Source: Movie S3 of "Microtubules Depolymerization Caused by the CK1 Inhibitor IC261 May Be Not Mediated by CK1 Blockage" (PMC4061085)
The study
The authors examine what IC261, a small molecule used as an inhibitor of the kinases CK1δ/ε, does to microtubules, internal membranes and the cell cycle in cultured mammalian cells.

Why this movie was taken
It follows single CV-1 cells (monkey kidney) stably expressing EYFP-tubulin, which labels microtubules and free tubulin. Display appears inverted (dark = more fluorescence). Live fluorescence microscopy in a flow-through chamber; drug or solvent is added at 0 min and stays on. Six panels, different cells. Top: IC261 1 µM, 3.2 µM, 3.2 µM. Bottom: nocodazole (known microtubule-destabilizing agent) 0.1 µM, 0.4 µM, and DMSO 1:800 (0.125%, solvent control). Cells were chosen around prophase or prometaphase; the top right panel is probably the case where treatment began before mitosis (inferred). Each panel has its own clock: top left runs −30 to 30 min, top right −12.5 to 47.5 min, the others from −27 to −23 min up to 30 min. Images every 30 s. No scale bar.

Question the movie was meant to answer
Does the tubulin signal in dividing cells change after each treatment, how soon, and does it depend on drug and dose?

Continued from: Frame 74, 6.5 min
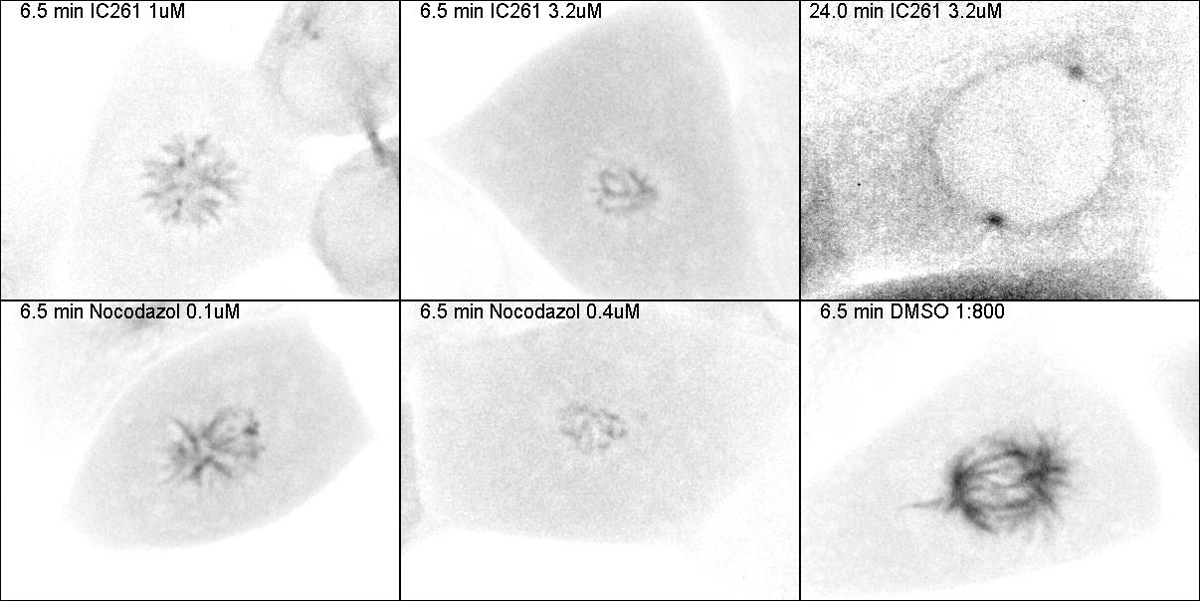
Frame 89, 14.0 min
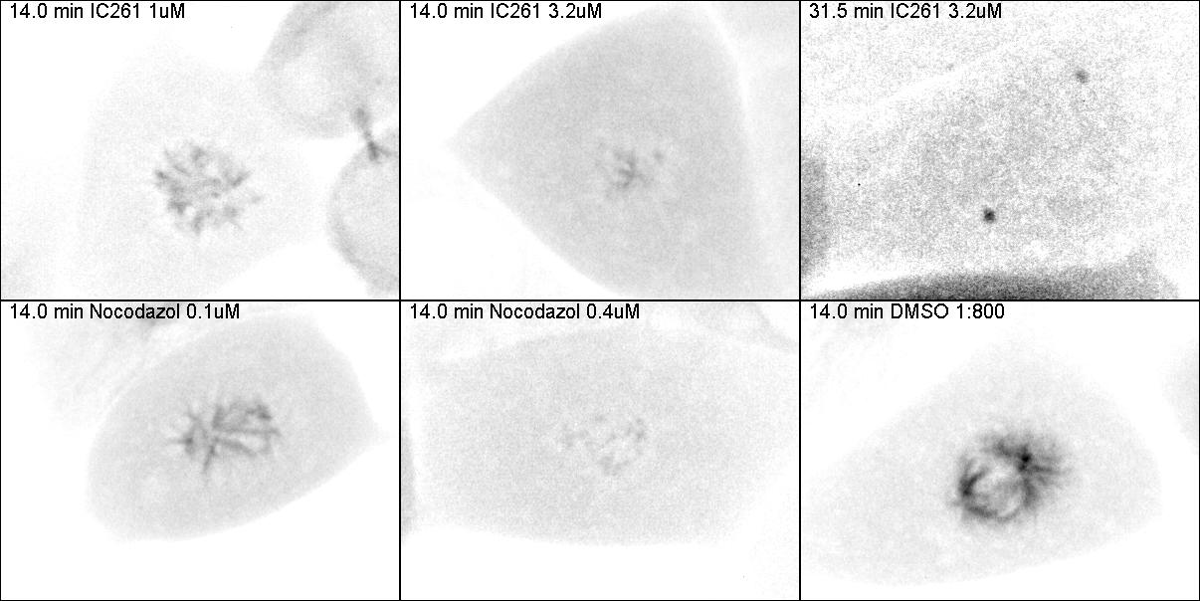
The second 3.2 µM IC261 cell completes nuclear envelope breakdown yet builds no microtubules by 31.5 min, so opening the nucleus does not quickly restore assembly. Tubulin in the former nucleus reaches the cytoplasmic level by about 24.5–25 min and then exceeds it, perhaps because the cell is thicker there. It leaves a pale centre, perhaps chromatin or a nucleolar remnant, that fades by about 27.5 min with the last trace of rim. The two probable centrosomes stay compact and about equally far apart without growing asters.

The first 3.2 µM spindle loses its ring and collapses to a small star of short bundles. At 0.4 µM nocodazole, the remnants scatter into faint specks over a wider area, perhaps kinetochore-attached stubs.

At the lower doses, 1 µM IC261 and 0.1 µM nocodazole, short bundles persist, suggesting partial suppression. In the 1 µM neighbour, the last specks of the daughter's aster and the fans beside the bridge go, but the bridge survives, consistent with stable midbody microtubules. The DMSO cell retracts its astral bundle by about 10 min but keeps a dense spindle, without anaphase.

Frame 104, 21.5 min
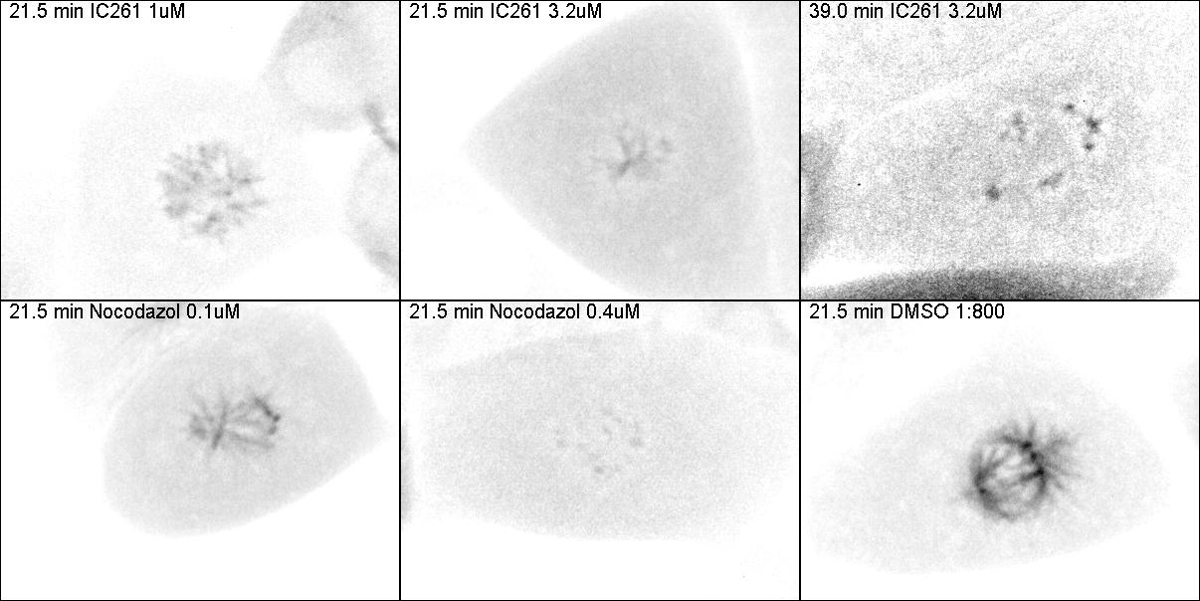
The second 3.2 µM IC261 cell starts building small tubulin assemblies several minutes after its nucleus opened. A faint extra focus appears near the upper centrosome by 32.5 min. More emerge from 34 to 39 min, some first as short lines, forming scattered clusters across the former nuclear area, while the lower focus becomes more diffuse. With the envelope gone, chromatin and kinetochores can promote local nucleation and stabilisation, known elsewhere through RanGTP and Aurora B. Short stubs there would therefore fit, although fragmenting centrosomes could explain the foci beside the upper one. None grows into a spindle.

The other 3.2 µM cell holds its small star, suggesting a residual stable population, whereas 0.4 µM nocodazole specks fade further. Rosettes at 1 µM IC261 and bundles at 0.1 µM nocodazole persist without bipolar recovery.

The DMSO spindle keeps extending astral fibres. Its right pole resolves into a row of foci by 21.5 min, perhaps imperfectly clustered extra poles, and anaphase remains absent. Its delay therefore cannot be a drug effect.

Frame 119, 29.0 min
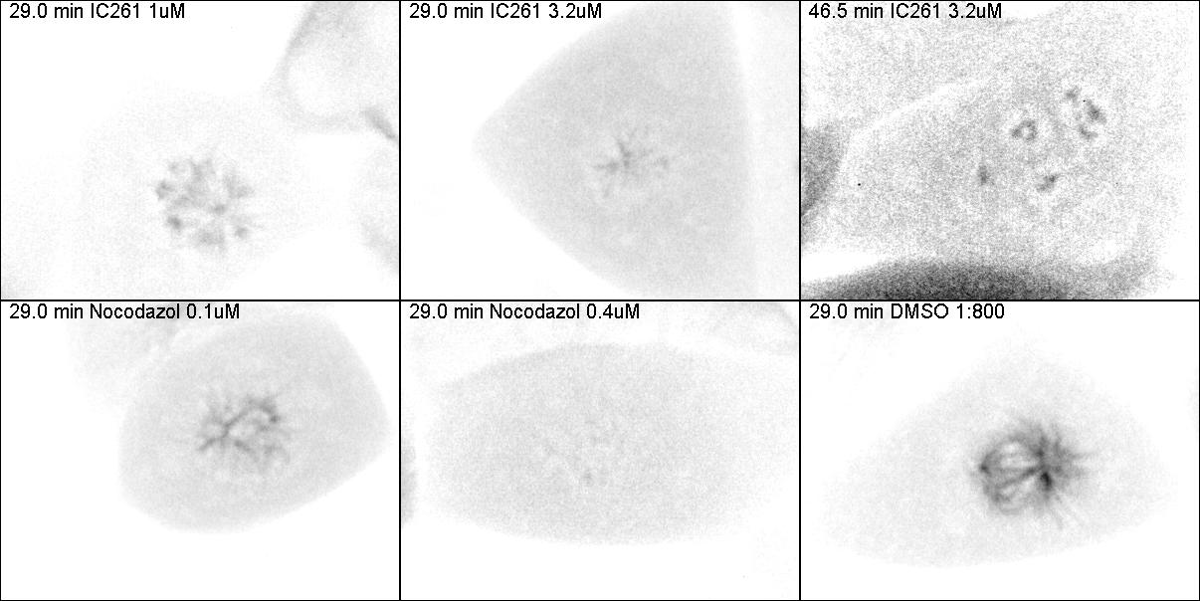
The treated cells have settled into a low-polymer state without rebuilding a bipolar spindle. In the second 3.2 µM IC261 cell, the small assemblies rearrange: the cluster central to the old nucleus opens into a ring by about 41–44 min, and the group near the upper centrosome follows by 45.5–46.5 min, while the lower probable centrosome weakens. Short stubs surrounding clumped chromosomes would give such pale-centred rings, favouring chromatin-linked assembly over centrosome fragmentation, though chromatin is unlabelled.

The first 3.2 µM cell keeps its star, its arms briefly extending near 28 min, so limited turnover probably continues. The 1 µM rosette gathers into patches, and 0.1 µM nocodazole bundles reconnect into a branched network. At 0.4 µM nocodazole, specks sink almost to background; bleaching may add to this.

The DMSO cell draws its right-hand foci closer and organises bundles between two opposed poles, strengthening the pole-clustering reading. Anaphase is still absent, but solvent has not stopped spindle assembly.

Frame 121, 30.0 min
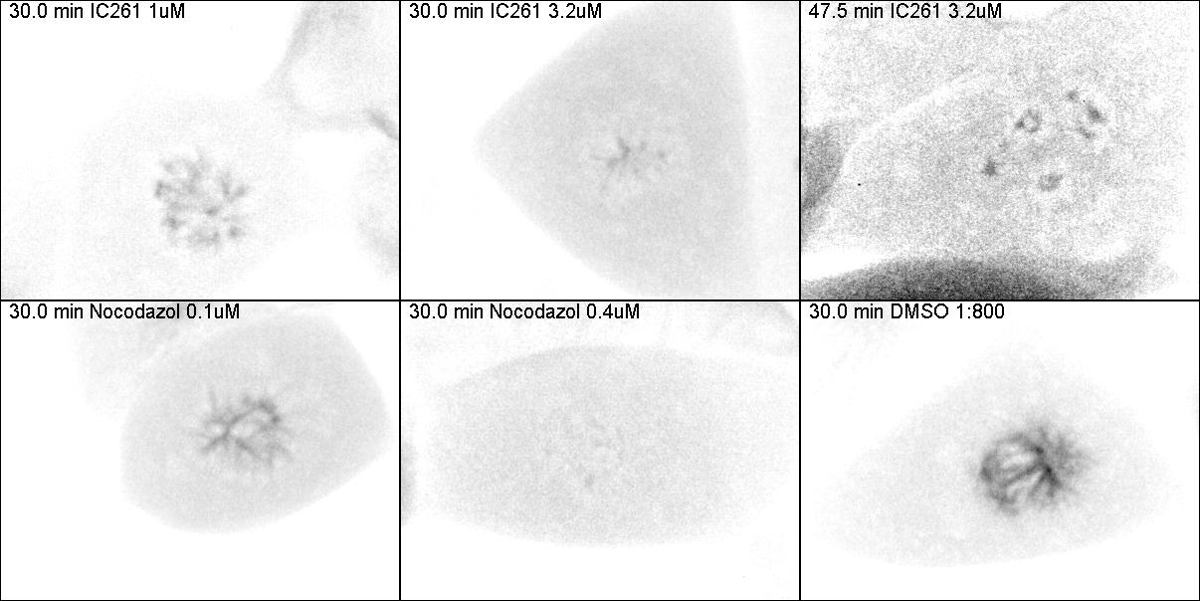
The treated cells end the recording with their microtubule loss sustained: no bipolar spindle returns in this last minute. In the second 3.2 µM IC261 cell, the lowest patch appears to open into a small pale-centred ring, as two others did earlier. That modestly supports short stubs surrounding chromatin, although one patch in noisy signal is weak evidence. The 1 µM rosette, the 3.2 µM star and the 0.1 µM nocodazole network persist, probably as stabler stubs near balance between growth and loss, while 0.4 µM nocodazole leaves barely detectable specks.

The DMSO spindle stays dense; its left pole loosens from a sharp focus into an arch, perhaps by tilting, still without anaphase.

Overall, IC261 acts within minutes and more strongly at the higher dose, resembling nocodazole. That speed suggests direct interference with tubulin assembly, but the movie does not show binding or exclude kinase effects, and each condition rests on one or two cells.

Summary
CV-1 spindles persist only while tubulin dimers keep replacing those lost from shrinking microtubules. Before treatment this turnover supports continuous remodelling. An untreated neighbour of the 1 µM cell elongates its anaphase spindle by −22.5 min and cleaves to a microtubule-filled bridge by about −16 min. The DMSO cell resolves about four foci into a mainly bipolar spindle by −5 min.

At 3.2 µM IC261, the mitotic spindle loses over a third of its signal between 0.5 and 1.5 min and collapses to a small star by 14 min. The other 3.2 µM cell, probably in prophase, keeps its cytoplasmic array until about 4.5 min, then loses nearly all resolvable microtubules by 12.5 min. It still opens its nucleus to tubulin at about 23.5–25 min, but later forms only small clusters. At 1 µM, the barrel breaks into a persistent rosette by 2.5 min.

Nocodazole at 0.4 µM removes about 40% of the spindle signal by 1.5 min and leaves specks by 14 min; at 0.1 µM a branched network survives. The DMSO spindle stays dense to 30 min without anaphase.

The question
Yes: spindle polymer falls within about 1–2.5 min of IC261 or nocodazole, and higher doses of each remove more. At 6.5 min the spindle keeps about 55% of its 0.5 min signal at 1 µM IC261 and 11% at 3.2 µM, 43% at 0.1 µM nocodazole and 11% at 0.4 µM, against 95% in DMSO. In the first 3.2 µM and both nocodazole cells the cytoplasmic haze rises as the spindle pales, as expected if polymer becomes dimer. Comparing −5.0 with 14.0 and 30.0 min shows the outcome best; −0.5 to 2.5 min shows the onset. DMSO keeps its spindle, so solvent, flow or bleaching alone cannot explain the loss.

The answer is clear for these cells but partial as a general result. Each condition has one or two cells and the spindles differed at the start. The prophase cell's mesh was already paling before drug, and prophase cells dismantle this array anyway. A third 3.2 µM cell in this study's washout movie shows the same early onset, and its spindle regrows after the drug is removed. Resemblance to nocodazole suggests direct action on tubulin. This movie does not show binding or exclude kinase effects, but a crystal structure places IC261 in tubulin's colchicine site (PMC7916759).

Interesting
1. The prophase 3.2 µM cell forms scattered clusters after nuclear opening, some becoming pale-centred rings by 47.5 min, while its probable centrosomes never grow asters. A solvent-treated prophase cell in a companion movie grows two asters before its nucleus opens. Chromatin or kinetochores may stabilise short microtubules despite the drug. Moderate confidence in the rings, low in the cause. Test with histone, kinetochore and centrosome markers, and RanGTP or Aurora B inhibition.

2. Extra poles appear before treatment in two cells, and DMSO shows apparent clustering. Centrosome amplification or pole fragmentation could explain the extra poles and perhaps the DMSO cell's delay. High confidence in extra foci, low in the delay's cause. Count centrioles in parental and tubulin-expressing cells, inhibit HSET or dynein, and image checkpoint proteins; a low-light control would test phototoxicity.

3. In 1 µM IC261 one of the neighbour's daughters loses its long-fibred centrosomal aster by about 4 min, and the fans beside the bridge thin, yet the bridge itself remains at 14 min. Crosslinked midbody microtubules may resist a dose that clears cytoplasmic ones. Good confidence in the contrast, moderate in the cause, since focus may differ. Measure tubulin turnover by photobleaching, with and without PRC1.

